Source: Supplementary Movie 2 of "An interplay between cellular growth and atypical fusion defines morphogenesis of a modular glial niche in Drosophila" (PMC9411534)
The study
Cortex glia (CG) surround neural stem cells and their newborn progeny in the larval central nervous system. The authors ask how individual CG cells grow and proliferate to build this network, and which kinds of cell cycle they use.

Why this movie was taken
It is part of the live imaging of CG nuclei in whole brains dissected from larvae and kept in culture medium. CG express RFP-tagged histone (label: CG > Hist::RFP), shown in grey, which marks the DNA/chromatin; cell membranes and cytoplasm are not labelled. No mutation or drug treatment is mentioned. Single panel, confocal, ventral side of the ventral nerve cord. The printed clock runs from 0 to 32 min over 33 frames, so about 1 min per frame if even; the methods give z-stacks every 2-3 min for live imaging in general. No scale bar is visible in the frames shown. Larval age is not stated for this movie.

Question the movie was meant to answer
What happens to the chromatin of a CG nucleus, in shape, arrangement and number of DNA masses, over about half an hour?

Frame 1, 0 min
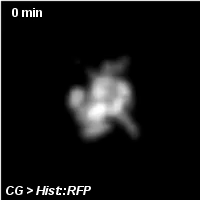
Cortex glia of the larval ventral nerve cord build a continuous meshwork whose chambers enclose neural stem cells and their newborn progeny, supporting and insulating them. To cover a growing population each glial cell must enlarge, and it can raise its DNA content by ordinary mitosis, by endocycling (replication without division) or by endomitosis (entering mitosis without completing division). Histone::RFP sits in nucleosomes, so it reports where the DNA is and how tightly it is packed, and following it for half an hour should show whether chromatin condenses, segregates or reorganises. Membranes and spindle are unlabelled, so cytokinesis itself cannot be judged here.

At the start, the chromatin is not a smooth, round interphase nucleus. It forms a clump of dense masses joined by dimmer material, with a rounded lobe on one flank and a thin arm extending from another. These are most likely condensed chromosomes in mitosis, but their stage is open. In another cortex glial cell of the same study a metaphase plate broke up into just such an irregular clump as its chromosome sets began to part, so early anaphase is at least as likely as prometaphase. That comparison also means the many projections are no sign of extra genome copies. A lobed interphase nucleus squeezed between neighbouring cells, or a dying nucleus, could look similar in one blurred view. Stretching into two sets would support anaphase; gathering into a plate would support prometaphase; persistent, rounding fragments would favour death.

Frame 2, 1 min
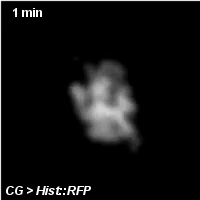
The glial chromatin has begun to stretch while staying one connected mass, lengthening by about a sixth along one axis and narrowing across it. That is what condensed chromosomes would do if spindle forces were starting to draw them toward two poles, so early anaphase now looks somewhat more likely than prometaphase, in which chromosomes usually gather toward a plate. The rounded lobe on the flank has become an elongated arm rooted in the main clump, so it was probably the tip of a chromosome arm seen partly end-on rather than a separate fragment. The densest mass runs as a bar into the thin arm on the opposite side, and darker gaps separate several thick, finger-like arms.

Chromatin this mobile fits poorly with a resting interphase nucleus, and rod-like arms fit poorly with the smooth, rounding balls of a dying one. Still, a tilt of the whole clump could produce part of the lengthening. The overall dimming goes with the chromatin spreading over a wider area, with perhaps some change of focus, so I would not read it as decondensation. No two sets have separated yet.

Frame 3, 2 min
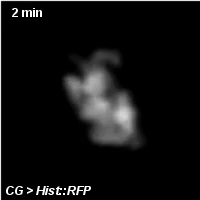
The glial chromatin is spreading out rather than gathering into a plate, and it lengthens for a second minute along the same axis, reaching about a quarter more than its extent at the start. The dense bar that crossed the clump a minute ago no longer holds together. Its material now appears as separate thick masses, two or three on one side and the densest on the opposite flank, with a darker cleft partly between them and dimmer chromatin still joining them. The bar was therefore probably a passing overlap of chromosome arms.

The stretch is one-sided: the masses on one side have moved outward while the far end has stayed nearly in place, and a faint arm there now stands clear as a bent hook, as a long, flexible condensed chromosome arm would.

Steady lengthening with a cleft opening across it is best explained by early, untidy anaphase, with sister chromosomes beginning to move apart. Continued prometaphase is less likely, because it would not be expected to stretch the whole set in one constant direction. Tilt could contribute, and the chromatin is still continuous between the two sides.

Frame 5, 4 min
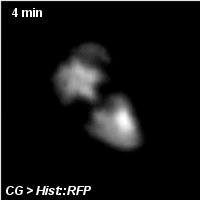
The glial cell is now segregating its chromosomes into two sets, so it has very probably entered anaphase. At 3 min a neck of chromatin still joined the two halves; by 4 min it has parted to a dark gap, with perhaps a faint trace where the arms nearly touch. Blunt fingers from both sets point into that gap while the far side of the denser set is smooth, as expected when kinetochores lead toward the poles and chromosome arms trail. Underneath, separase has probably cut the cohesin holding sister chromatids together, letting shortening microtubules pull them apart. The chromatin has lengthened every minute along nearly one axis, by about two fifths since the start, so this parting continues one movement rather than beginning a new one.

The faint curved chromatin beyond the other set lies on its poleward side, where trailing arms would not be expected; it may be out-of-focus or stray chromosomes. The sets differ in brightness, but their summed histone signals differ by only about a tenth, so roughly equal DNA shares are plausible. Depth could still mislead, so equality remains unproven.

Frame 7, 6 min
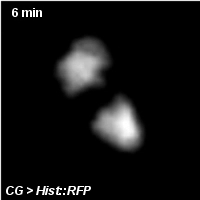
The glial cell is completing chromosome separation, probably in late anaphase. The gap that opened at 4 min has widened into a clear zone, with no visible chromatin bridge or lagging arm, so the sister arms appear to have disentangled, a step that generally needs topoisomerase II. Trailing fingers that faced the gap are now shorter and blunter, and each set looks more compact, as expected when arms are drawn in behind their kinetochores; slight blur at 6 min may exaggerate this smoothing.

Most of the visible movement is by the dimmer set, while the denser one stays nearly in place. Shortening kinetochore fibres and sliding midzone microtubules could both contribute, but tissue drift or a tilted spindle could make the motion look one-sided.

The faint poleward chromatin has brightened and now sits directly against its set as a dimmer cap, so it was more likely part of that set at another depth than stray chromosomes. Two sets alone cannot distinguish full division from endomitosis, because no membrane is labelled.

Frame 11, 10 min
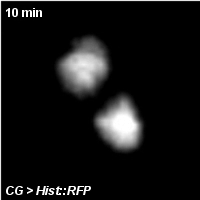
The glial cell has stopped pulling its chromosome sets apart and is probably passing into telophase, with each set consolidating into one mass. After the fast separation up to 6 min, the distance between the sets levels off and by 10 min has slipped back very slightly, so poleward movement seems finished. The denser set partly fills in the cleft between its two trailing fingers, while the other set loses its angular arms and becomes rounder, its dim poleward cap still distinct.

In other animal cells, chromosomes gather this way at mitotic exit as Cdk1 activity falls and dephosphorylated BAF cross-bridges them into a single nucleus [PMC11835388]; something similar is likely here, though no envelope is labelled. Both sets brighten, by about a sixth in total, without shrinking in outline. Tighter packing in the plane would keep the total and shrink the outline, so a change in depth or focus probably contributes, and the denser core is too bright on the display to judge. Clear decondensation has not begun.

The sets stop about 1.4 set-diameters apart, centre to centre, against about 1.7 in another cortex glial cell of the study whose nuclei stayed separate. This could reflect limited spindle elongation or a tilted spindle, and does not by itself indicate endomitosis.

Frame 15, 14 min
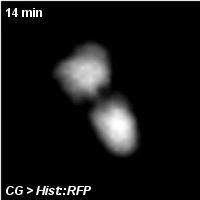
The glial cell is probably moving from telophase into early nuclear rebuilding, as its two chromosome sets begin to loosen and draw closer together. The denser set shows this best: its two trailing points, still sharp at 11 min, are absorbed into a smooth, longer oval by 13-14 min, its outline grows by almost a tenth from its size at 10 min, and its very bright core shrinks. Its total histone signal does not fall, so bleaching is not the reason. Loss of Cdk1-dependent packing, followed by nuclear import once an envelope has sealed, would produce such rounding and swelling, though refocusing could add to it.

The gap has narrowed until the blurred edges nearly touch, partly because the denser set expands toward it and partly because the whole other set, poleward cap included, shifts inward. Relaxation of the disassembling spindle could allow this, as could tissue movement or rotation in depth. In another cortex glial cell of the study, two separated nuclei approached by about a fifth and then moved apart again, so approach alone does not mean reunion. A completed cleavage furrow could still separate neighbouring daughter nuclei, while endomitosis or a shared cytoplasm also remains open. The sets remain two masses, so nothing here shows nuclear fusion.

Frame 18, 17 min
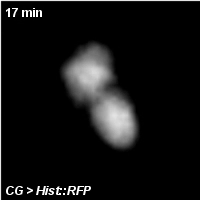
The glial cell probably continues mitotic exit, its two chromatin masses loosening while they come into apparent contact. The denser set's bright core fades steadily and its histone signal evens out, whereas the other set dims little. Bleaching should affect both, so chromatin decondensation is the better explanation, although this set could also be moving out of focus. Its outline hardly enlarges now, so any further swelling would have to be in depth.

The masses draw together mainly by whole-body movement: the denser set's far end moves inward, and the other set's outer point retracts as it shifts toward its partner. A dark cleft persists through 16 min, then dim signal fills its middle at 17 min, leaving notches on both sides. These notches suggest two nuclei touching or overlapping in depth, rather than one fused nucleus. Such close contact makes a shared cytoplasm more plausible, but a thin membrane between neighbouring daughter cells would be invisible here.

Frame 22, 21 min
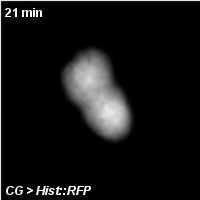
The cortex glial cell is bringing its two chromatin masses into a single, continuous-looking body. This raises the likelihood of a form of endomitosis in which segregated chromosomes return to one polyploid nucleus; in the subperineurial glia of the same brain, endomitosis instead leaves several nuclei in one undivided cell [PMC5818001], so reunion is not required for it. A dim groove still marks the junction at 18 min, but histone signal fills most of it by 19 min, and from then to 21 min a shallow dip remains between two brighter centres, with a broad waist. The body also shortens as both outer ends move inward, so decondensation alone cannot explain the joining.

The less dense mass evens out and its poleward cap blends into a rounder outline, consistent with continued chromatin relaxation and nuclear rebuilding. The denser mass keeps a bright core, perhaps more compact heterochromatin.

The notches have become much shallower, which weakens my 17 min preference for two separate nuclei. One envelope enclosing both sets or fusion of two nuclei could produce this, but so could pressed-together nuclei or rotation that overlaps them in depth. Without an envelope or membrane marker, neither fusion nor failed cytokinesis is shown; renewed separation would favour temporary overlap.

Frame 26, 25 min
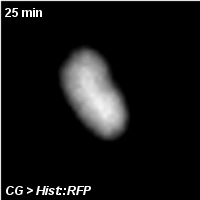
The cortex glial cell is remodelling its joined chromatin from a two-lobed body into something closer to one elongated nucleus, which strengthens the case for endomitosis ending in reunion. The waist straightens on one flank by 23-24 min, while the opposite notch becomes shallow at 22 min, deepens again at 23 min and is shallow once more at 25 min. Inside, the junction fills steadily: two separate bright centres give way at 25 min to a dense band of histone running across it. The body's length barely changes, so the two sets are no longer simply approaching each other; chromatin is probably redistributing across the junction inside a shared or newly merged envelope. The centre brightens by about a tenth while the outline stays the same size, so this is not simple relaxation of the chromatin.

Two nuclei rolling over one another in depth could also hide one notch, deepen the other and add signal in the middle, so the band does not prove mixing. The groove between the centres has not reopened, however, which makes passing overlap less likely. Whether the cytoplasm also remained undivided is still unseen.

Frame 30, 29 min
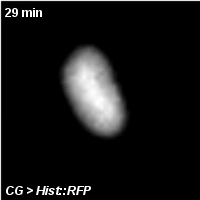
The cortex glial cell now seems to hold its chromatin in one elongated nucleus that is settling slowly, which fits endomitosis with reunion better than two daughter nuclei lying side by side. The last notch shallows until 27 min and then hardly changes, so at 29 min a slight indentation still marks the former junction. The dense histone band, strongest in one former lobe at 25 min, now runs without a break well into the other. Length changes little, so the joined body is mainly smoothing its contour, probably as a shared envelope and the lamina beneath it even out.

The centre brightens while the rim stays dim. Denser heterochromatin could explain it, but so could better focus, a thicker middle or two nuclei stacked in depth. Twelve minutes of contact without renewed separation makes passing overlap less likely, but mixing of the two genomes and the state of the cytoplasm remain unproven.

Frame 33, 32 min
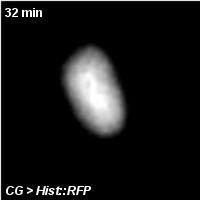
The cortex glial cell has reached a stable state, with its chromatin in one elongated body whose size and dense central band barely change over these three minutes. The slight notch on one flank persists to 31 min and is almost gone at 32 min, so a trace of the two-lobed origin remains nearly to the end. The band's brightest part shifts between frames without parting into two clear centres, though the display is at its limit there. The small dim spot in it at 32 min is too brief to call a reforming nucleolus.

The whole sequence, condensed chromosomes that separate into two sets and then come together for about 15 minutes without reopening, best fits endomitosis. Another cortex glial cell of the same study makes the contrast: after a similar anaphase its two nuclei rounded up and stayed apart for the remaining 20 minutes or so, as in ordinary nuclear division. A reunited nucleus would keep both genome copies, probably supporting the growth of a very large glial cell. Two tightly apposed nuclei remain possible, and envelope and membrane markers would be needed to show one nucleus in an undivided cytoplasm.

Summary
Cortex glia enclose neural stem cells and their progeny, and can increase their DNA content with or without dividing. Histone::RFP shows one such cell passing through a mitosis-like chromosome cycle. At 0-1 min its chromatin is a clump of thick, arm-like masses, condensed chromosomes already stretching along one axis, probably in early anaphase. By 4 min it has parted into two sets with arms trailing into the gap. The gap widens until 6 min, probably through spindle forces. By 10 min separation has stopped and the sets have rounded into single masses, as in telophase. From about 11 to 14 min the denser set smooths and loosens, and the gap narrows. The masses come into apparent contact at 17 min, and by 19-21 min they look continuous with a broad waist. The waist then fills, and a dense histone band crosses the former junction from 25 min. At 32 min one elongated body remains. This best fits endomitosis: chromosomes segregate, then probably return to one polyploid nucleus. In another cortex glial cell of the study, two nuclei stayed apart after a similar anaphase.

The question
The chromatin goes from one irregular, condensed clump to two separate masses, then back to one smooth, elongated body. The movie answers the question clearly for shape and arrangement in projection, and for the visible count: one mass at 0-3 min, two distinct masses at 4-16 min, contact at 17 min, and one continuous-looking body from about 19-21 min that does not reopen by 32 min. It answers only partly whether that body is a single nucleus. Two tightly pressed or overlapping nuclei could look alike, and neither envelope nor cell membrane is labelled. Failed cytokinesis, and so endomitosis, is inferred rather than shown.

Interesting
First, the sets approach each other after separating (about 11-21 min), with both outer ends moving inward. In the comparison cell the nuclei also drew about a fifth closer but then moved apart, so lasting contact, rather than approach, is what sets this cell apart. Spindle disassembly, or active pulling by microtubules or actin, could bring the sets back; tissue movement could contribute. The approach is clear, its cause a guess. Imaging tubulin and a membrane marker, then depolymerising microtubules after anaphase, would test this.

Second, the two sets differ in peak brightness at 4-14 min, and the dimmer one carries a faint poleward cap, yet their summed histone signals differ by only about a tenth or less. Different depth or packing, or unsynchronised mitotic exit, therefore explains the contrast better than grossly unequal chromosome shares. My confidence is moderate, because the brightest core reaches the display limit. Summed histone intensity through full z-stacks, with centromere and lamin markers, would help.

Third, the dense band crosses the former junction from 25 min and persists to 32 min, brightening while the outline keeps its size. Heterochromatin from both sets may be clustering in a shared nucleus, two nuclei may overlap, or the body may be moving into better focus. I am moderately sure of the band, unsure of mixing. Photoconverting histone in one set at 10 min, with a lamin label, would show whether chromatin mixes.

